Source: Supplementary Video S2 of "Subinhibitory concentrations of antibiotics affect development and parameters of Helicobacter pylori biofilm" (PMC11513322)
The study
The authors expose multidrug-resistant clinical strains of H. pylori, chosen as strong biofilm producers, to low doses of clarithromycin, metronidazole or levofloxacin, and examine cell clustering and biofilm.

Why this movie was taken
It is one of four time-lapses of strain 2CML (untreated control and three antibiotics). Here the bacteria are in clarithromycin at one quarter of the minimal inhibitory concentration. A dense suspension (10^9 CFU/mL) in BHI broth with 5% fetal calf serum was filmed in a 12-well plate at 37°C in microaerophilic conditions with an inverted fluorescence microscope. Green is CellTrace CFSE, a non-toxic dye added to make the bacteria visible. Single panel; one image per minute for 1 h (about 61 distinct frames, each repeated in the file). No scale bar is visible in the frames shown.

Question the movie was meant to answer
How do the coverage of the field and the grouping of the bacteria change, if at all, during 1 h in this antibiotic?

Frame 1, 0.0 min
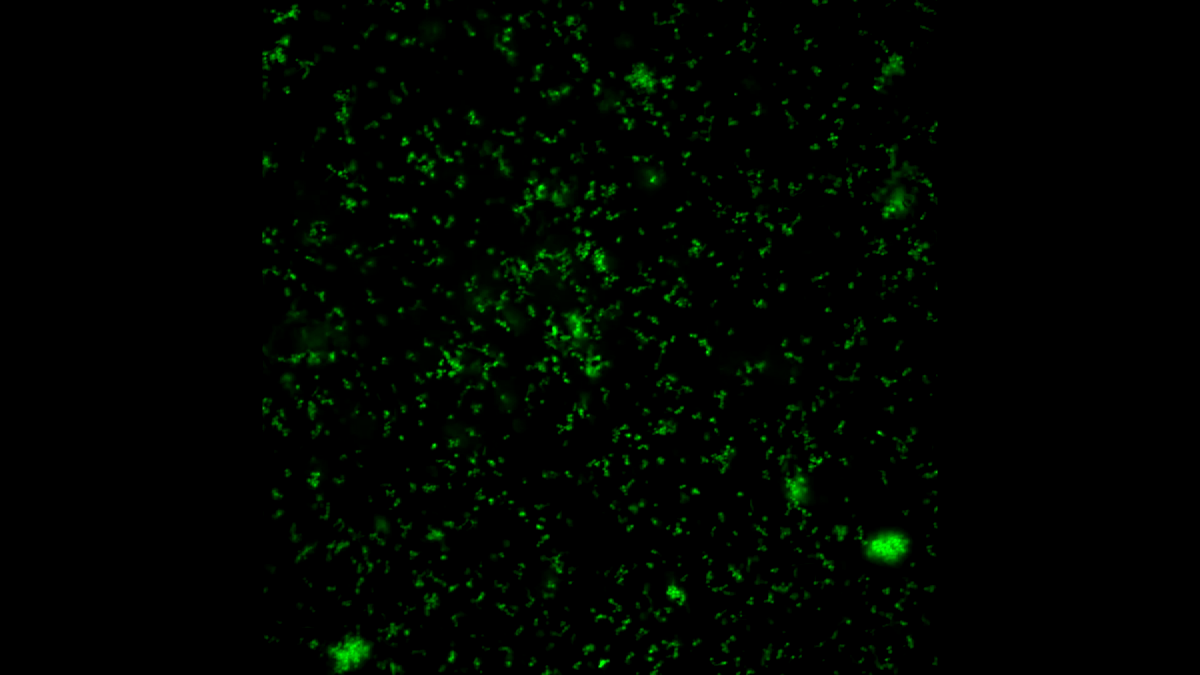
These are *Helicobacter pylori*, curved, flagellated gastric bacteria that swim singly but can also stick to one another through outer-membrane proteins and surface polysaccharides, then embed themselves in a matrix of polysaccharide, protein and extracellular DNA. CFSE becomes fluorescent after cleavage by esterases and binds covalently to cell proteins, so it marks where labelled cells are; it shows neither matrix nor, by itself, continued viability. Clarithromycin binds the 23S rRNA in the large ribosomal subunit and blocks elongation of the peptide chain. At a quarter of the MIC, growth should continue, but partial translation stress may alter surface proteins and motility. In other bacteria, low antibiotic doses often promote biofilm. Because *H. pylori* typically takes hours to double, regrouping within this hour would more likely reflect collision, adhesion and settling than growth.

The population is already partly aggregated: most cells lie as singles, pairs or short branching chains with open medium between them, while a few have joined compact clumps of many cells. Hazy patches are probably cells or clumps above the focal plane, a reserve that could still settle. Whether these clumps predate the drug cannot be told from one frame, nor can motility.

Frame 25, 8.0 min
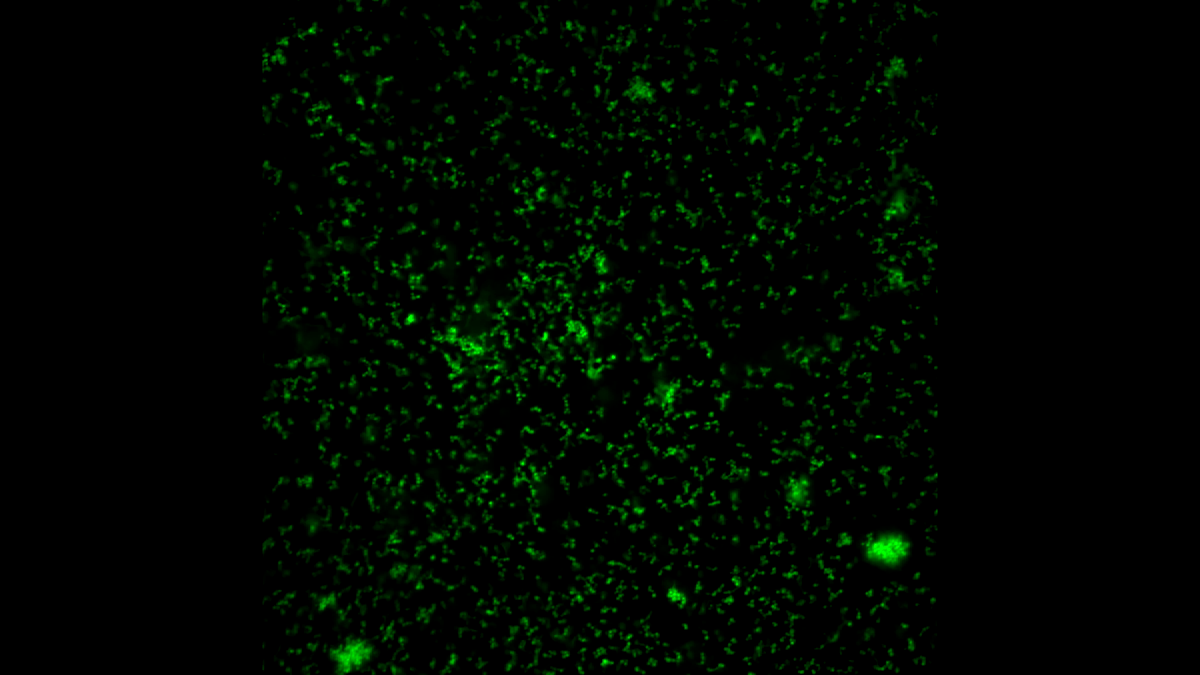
The bacteria are accumulating on the well floor, mainly by sedimentation from the suspension above: singles and short chains fill the gaps, and labelled cells cover about 16% of the field instead of 11%, far too quickly for division (7 to 14 h per doubling in one defined medium, PMC3368855). Some arrive already aggregated. Beside the central group, a diffuse haze at 5 min sharpened into a compact clump by 6 min and stayed there, as expected for an aggregate dropping into the focal plane. Another landed on the opposite flank of that group, then shifted slightly and spread into a short curved chain. This supports the earlier guess that the hazy patches were a reserve able to settle.

Reaching the floor is not yet the same as staying put. The large founding clumps hold their positions without growing, but allowing for chance overlap only about a third of the in-focus cells are still in place a minute later. Most singles and short chains are therefore probably loose, shifted by Brownian motion, weak flow or swimming, which one-minute sampling cannot separate. Nothing yet requires a clarithromycin response; a dense untreated suspension would probably settle too.

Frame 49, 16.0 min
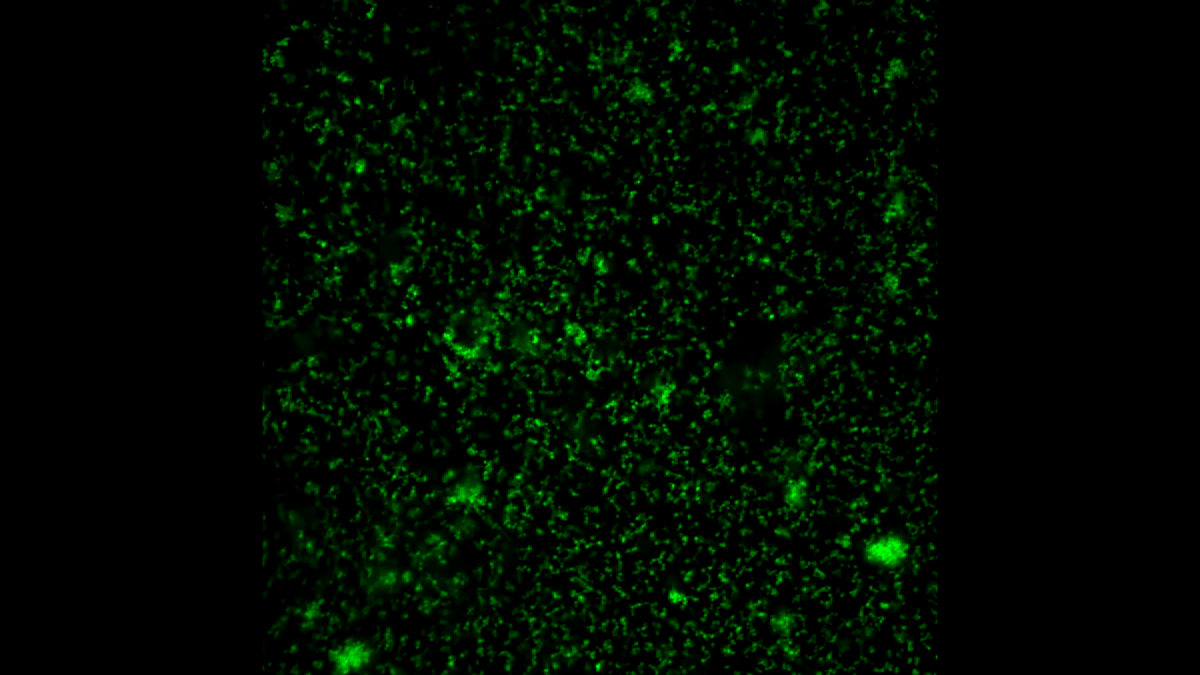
The bacteria are still raining onto the well floor, and the layer is filling in, mainly with singles and short chains, from about 16% to 22% of the field. Ready-made aggregates arrive too. On the near side of the central group, a diffuse clump at 9 min was compact by 10 to 11 min, so settling took a minute or two; from about 14 min it shifts slightly and haze gathers along its far side. Smaller clumps have joined the far and near parts of the field by 16 min, and fresh haze on the near side suggests more are still above.

Aggregates and loose cells behave differently on the floor. The curved chain keeps its shape from 8 to 16 min, while only about a third of in-focus cells stay put for a minute, so mutual adhesion or greater weight probably steadies the groups. The founding clumps have not enlarged, and delivery from above outweighs recruitment across the surface. One patch beyond the central group gains no cells, and the few in its middle, sharp at first, have blurred by 16 min; probably something there is lifting them off the floor. None of this distinguishes a clarithromycin effect from ordinary settling.

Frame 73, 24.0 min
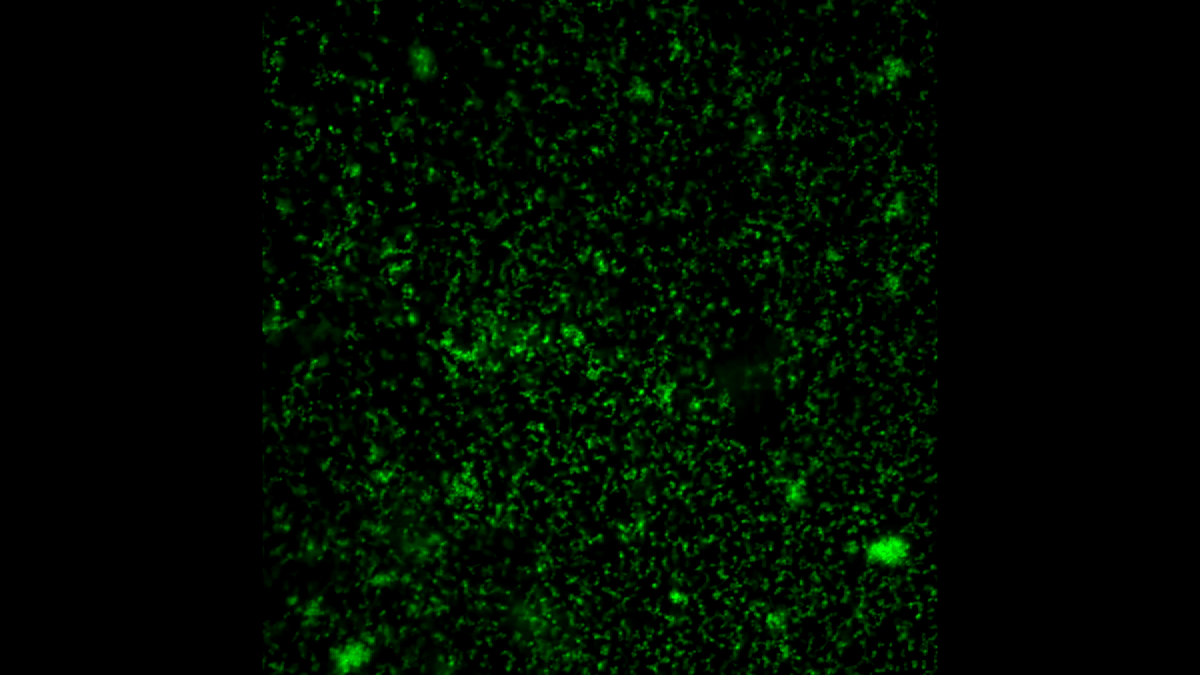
The bacteria keep settling, and this interval shows that some aggregates loosen after landing while others gain material. On the near side of the central group, the compact clump relaxes between about 16 and 19 min into a more open patch of distinguishable cells and short chains, and stays that way; it lengthens toward the far side and its core dims by about a fifth. Its upper cells probably slid or sank onto the floor, as expected if weak cell-to-cell contacts rather than a stiff matrix joined them. A focus shift is less likely, because neighbouring chains stay sharp and the two large founding clumps remain compact.

By contrast, an older clump at the edge of the far part enlarges between about 19 and 21 min, when a loose group settles against its flank and remains attached. Another aggregate appears as haze in the far part at 20 min and sharpens through 24 min, while new haze gathers on the near side. Coverage rises only modestly, to about 26%. Around half of the in-focus cells now stay in place from one minute to the next, up from a third, so the floor population is starting to anchor or crowd. Whether clarithromycin influences this cannot be told here.

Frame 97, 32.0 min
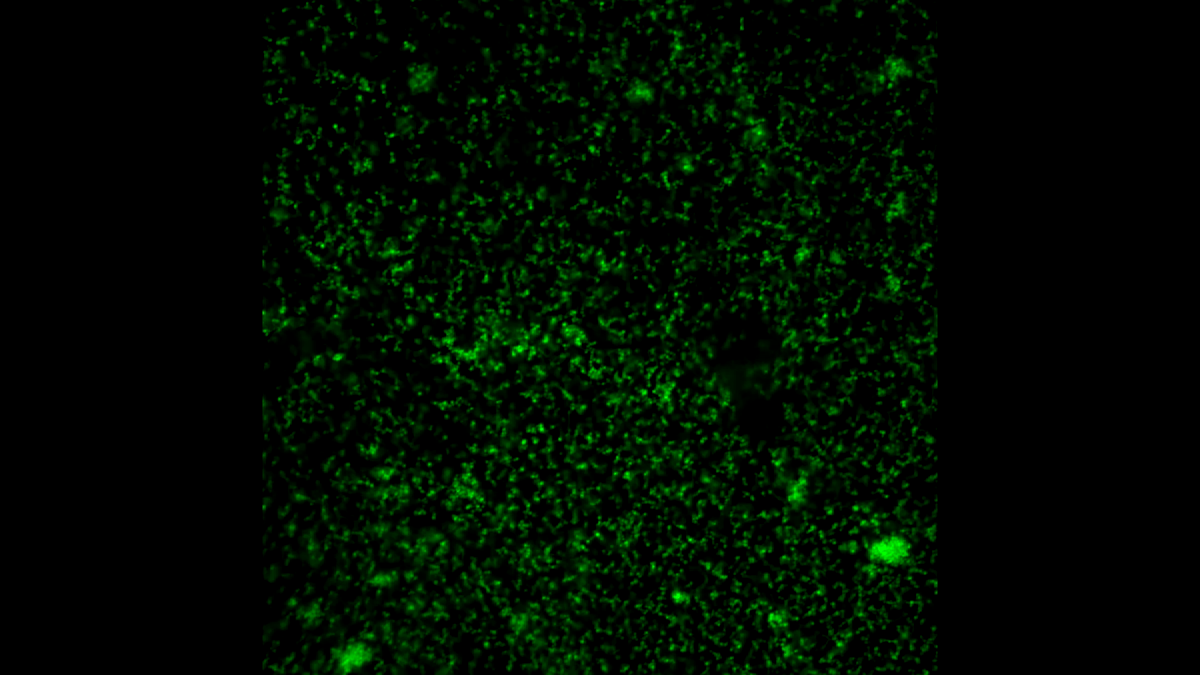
The bacteria keep settling into a denser but still mostly open layer, and the newly landed aggregates differ in how they behave. In the far part of the field, the hazy clump slides by more than half its own width toward the field's centre by 30 min, then stops. Its cells become resolvable but its outline hardly changes, so it moved as a cohesive unit and probably settled fully into focus rather than spreading. On the far side of the sparse patch, a haze at 29 min becomes a compact bright clump by 30 min and stays compact. The near-side haze condenses by 25 min, is granular by 27 min and remains a distinct group. A small new clump also joins the far part by 31 min, so delivery from above continues.

The two large founding clumps stay compact without enlarging. Net coverage rises only to about 29%, but roughly two thirds of in-focus cells now keep their place for a minute, so anchoring or crowding is advancing faster than filling. The sparse patch resists filling even as its surroundings fill, supporting a local obstruction. Clarithromycin's contribution remains undetermined.

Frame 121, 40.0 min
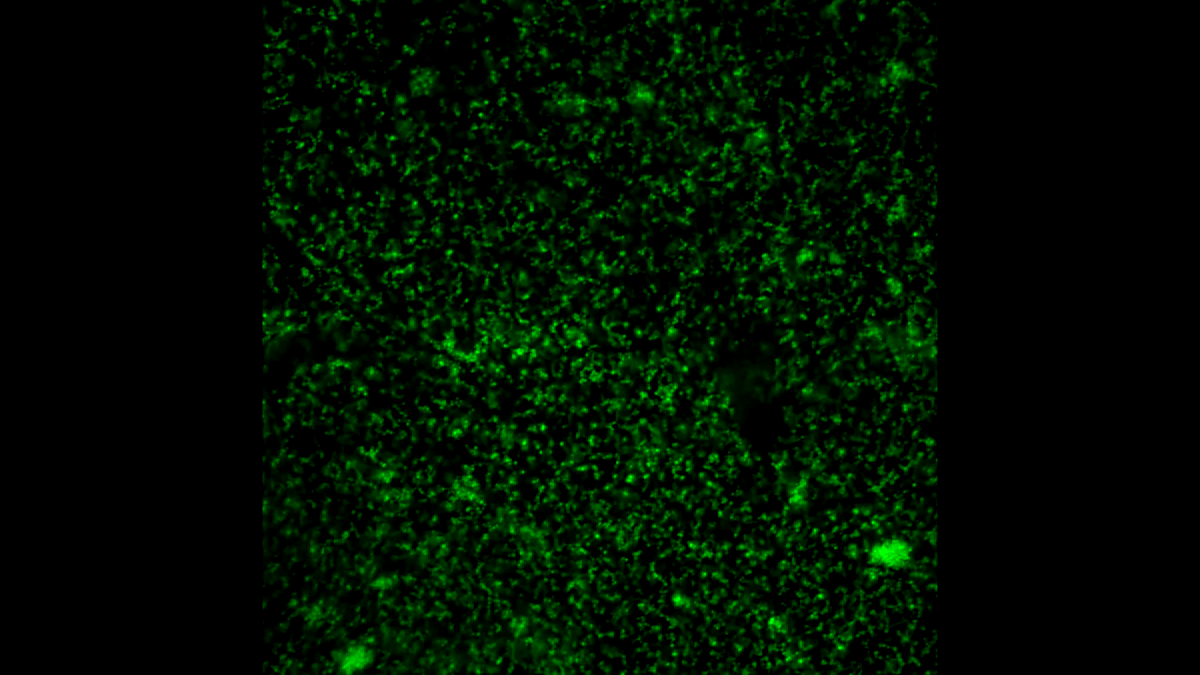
The bacteria are being delivered faster again, from about 29% to 36% coverage, and the arriving aggregates mostly land as loose patches. Between the central group and the sparse patch, a diffuse cluster appears at 33 min and becomes a granular patch over the next few minutes, still somewhat brighter than its surroundings at 40 min. A small far-side clump that was compact at 32 min has lost its core by 33 to 34 min. New loose groups gather elsewhere in the far part from about 36 min, and a broad one lands beyond the sparse patch at 39 min.

Weakly bound cells are therefore probably spreading as some groups settle, but not all do: the clump that landed on the far side of the sparse patch before 32 min is still compact, as are the two founding clumps, so cohesion differs between aggregates. About three quarters of in-focus cells now hold their place for a minute, consistent with adhesion or simple crowding. Cells edge slightly into the sparse patch around 36 min, while its darkest part stays empty, so the probable obstruction is local. Clarithromycin's role cannot be judged from this movie alone.

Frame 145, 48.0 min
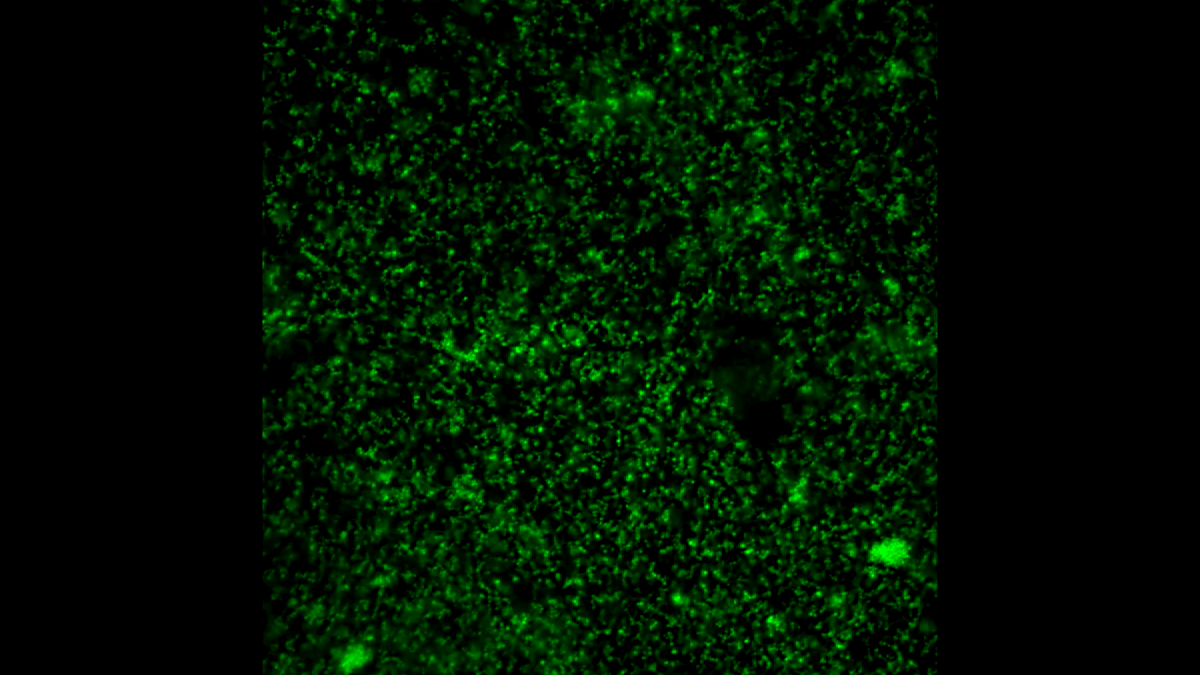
The bacteria are still arriving as loose groups, and they now increasingly lie over cells already on the floor. Coverage rises from about 36% to 43%, but much of the gain is soft haze, strongest in the near part of the field, while sharply focused cells increase little. The founding clumps stay sharp, so this probably reflects cells stacked above the focal plane rather than lost focus.

Between the central group and the far part, a diffuse group appears at 42 min, is broadest near 44 to 45 min, and by 48 min has largely resolved into short chains and small clusters among the cells already there. A smaller one, just beyond the central group, follows a similar course from about 43 min. At 48 min, fresh haze bridges two far-side clumps that had stayed apart. Those clumps have not moved toward each other, so a third group probably settled between them rather than the pair merging by attraction.

The two founding clumps are no larger, and the broad group beyond the sparse patch persists. The sparse patch stays open, and the slight entry of cells around 36 min was not sustained. Ongoing sedimentation still explains all this without a clarithromycin effect.

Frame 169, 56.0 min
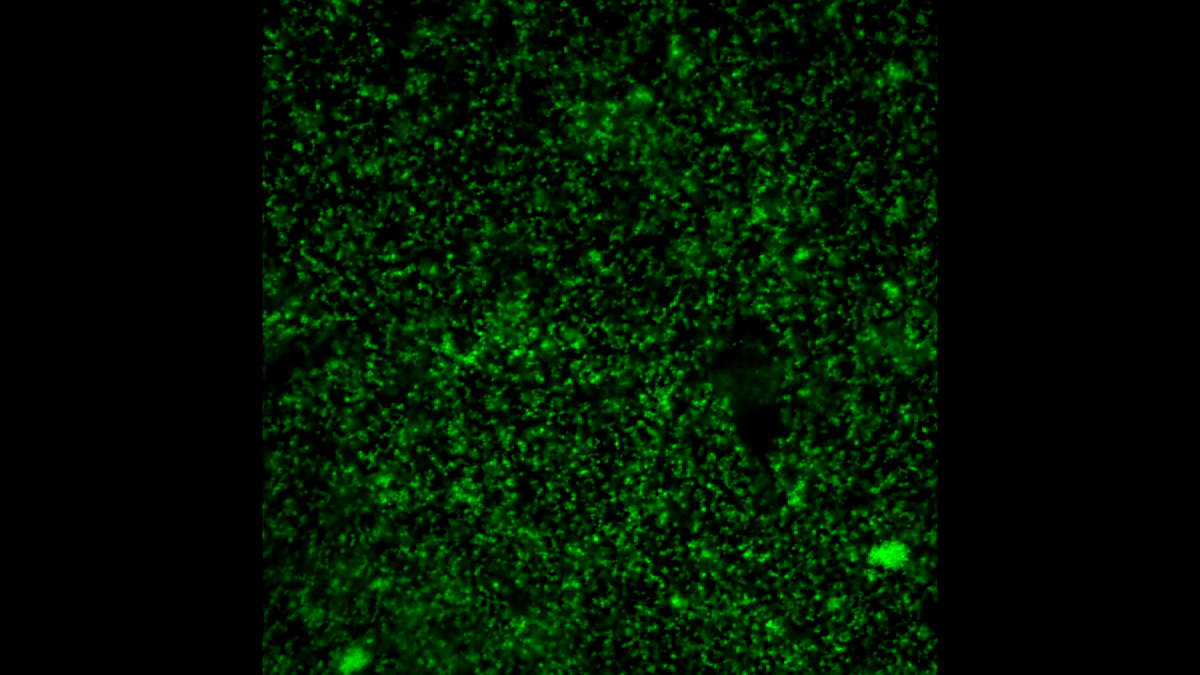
The bacteria are still settling, and the far-side bridge now looks like an aggregate that lasts while loosening slightly. It brightens until about 51 min, then turns granular and a little dimmer, yet at 56 min it still stands out from the surrounding layer and reaches toward the field's centre. The compact clump at one end is the older one it landed beside, not a remnant of the bridge. Weak contacts probably let some of its cells sink and spread while most stay together.

A fresh loose group becomes clear just beyond the central group at about 52 to 53 min and is still there, slightly more granular, at 56 min. A hooked chain beside it keeps its shape throughout. About four fifths of in-focus cells also stay put for a minute, so most cells on the floor are now adherent or at least too crowded to move.

The founding clumps stay compact and no larger, and the sparse patch keeps its empty core. Coverage climbs from about 43% to 51%, one of the largest gains of the hour, and mostly as haze over the existing layer, so deposition has not run out. Whether clarithromycin weakens or strengthens cohesion cannot be judged from this movie alone.

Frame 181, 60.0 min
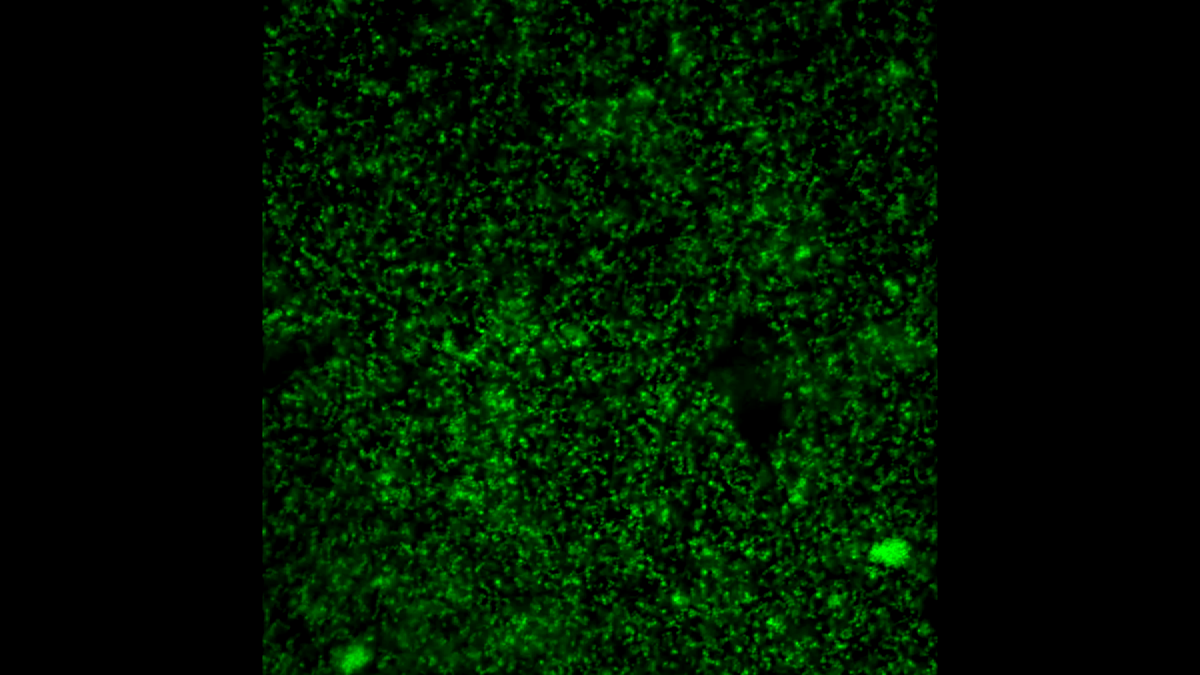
The bacteria are still arriving from suspension at the end of the hour. On the near side of the hooked chain, a loose group is absent at 58 min, appears at 59 min and is brighter and more compact toward the chain at 60 min, over cells that barely move. Such a rapid local gain fits an aggregate settling from above, not division or crawling; whether it will flatten is not seen. The hooked chain and a nearby ring of cells keep their shapes, supporting adhesion or crowding on the floor.

The founding clumps stay compact and no larger, and the sparse patch remains open. Over the hour, coverage has risen about fivefold, from roughly 11% to 55%: the in-focus floor layer filled fastest before 16 min, then total coverage climbed quickly again after 32 min as hazier cells piled above it. Cells became steadily more fixed, from a third to more than four fifths keeping their place for a minute. Some landed groups loosened while others persisted. CFSE shows neither matrix nor viability, so biofilm formation cannot be inferred. Sedimentation with variable cohesion is sufficient explanation; this movie alone cannot show a clarithromycin effect.

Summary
*H. pylori* cells in suspension sink to the well floor and are gradually immobilised there. Division contributes little, because doubling takes hours (7 to 14 h in one defined medium, PMC3368855). At 0 min the bacteria lie as singles, short chains and a few compact clumps, covering about 11% of the field. The in-focus floor layer fills fastest before 16 min; after 32 min total coverage climbs quickly again as hazier cells pile above it.

Landing is not the same as sticking. Early on, only about a third of in-focus cells keep their place for a minute, while clumps stay still; by 56 min more than four fifths do. Adhesion or crowding could do this. Ready-made aggregates also arrive, first as haze and then as sharper groups. Some loosen, as one does between about 16 and 19 min; others persist, including a clump that lands at 29 to 30 min and stays compact, and the far-side group from 48 min. A loose group is still landing at 59 to 60 min.

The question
The movie answers this partly. Coverage rises about fivefold, from roughly 11% at 0 min to 22% at 16, 29% at 32, 43% at 48 and 55% at 60 min, by a fixed brightness threshold that includes haze. Grouping changes less: cells become closer neighbours and the field more even, a few landed groups last, one older far-side clump gains a group at 19 to 21 min, and the two founding clumps do not enlarge. Contact through crowding is not proof of adhesion.

The three companion movies, one of which should be the untreated control although none is labelled, also fill (about 30 to 63%, 11 to 61% and 8 to 50%), and their cells also become more fixed. Accumulation and immobilisation are therefore not specific to clarithromycin. The movies start at different densities and there is one of each, so a modest drug effect on rate or cohesion cannot be judged. CFSE does not reveal matrix, so biofilm is not shown.

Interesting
First, aggregates differ in cohesion: some open within minutes, one slides as a unit without spreading, and others stay compact. In another strain, aggregation needed surface proteins, including AlpA and AlpB, and was insensitive to DNase (PMC13393416), so differences in surface adhesins are a reasonable guess. I am confident of the difference, not of its cause. Adhesin mutants and protease or DNase treatment during z-stack imaging would test it.

Second, a patch beyond the central group stays sparse. It holds about as many in-focus cells at 60 min as at 0 min, while its surroundings fill roughly threefold, and its middle cells blur by 16 min. A local obstruction such as debris, a bubble or a surface defect is most likely; locally poor adhesion is possible. Similar dark gaps appear in companion movies, so a drug effect is unlikely. Brightfield z-stacks would help.

Third, several clumps distinct at 0 min stand out less by 60 min, and one founding clump loses about a fifth of its area. The other keeps its brightness, so dye bleaching is unlikely to be the main reason. Cells may be shed or spread, or a brighter surrounding layer may hide clump edges. Confidence is low to moderate; confocal volume measurements would separate these.

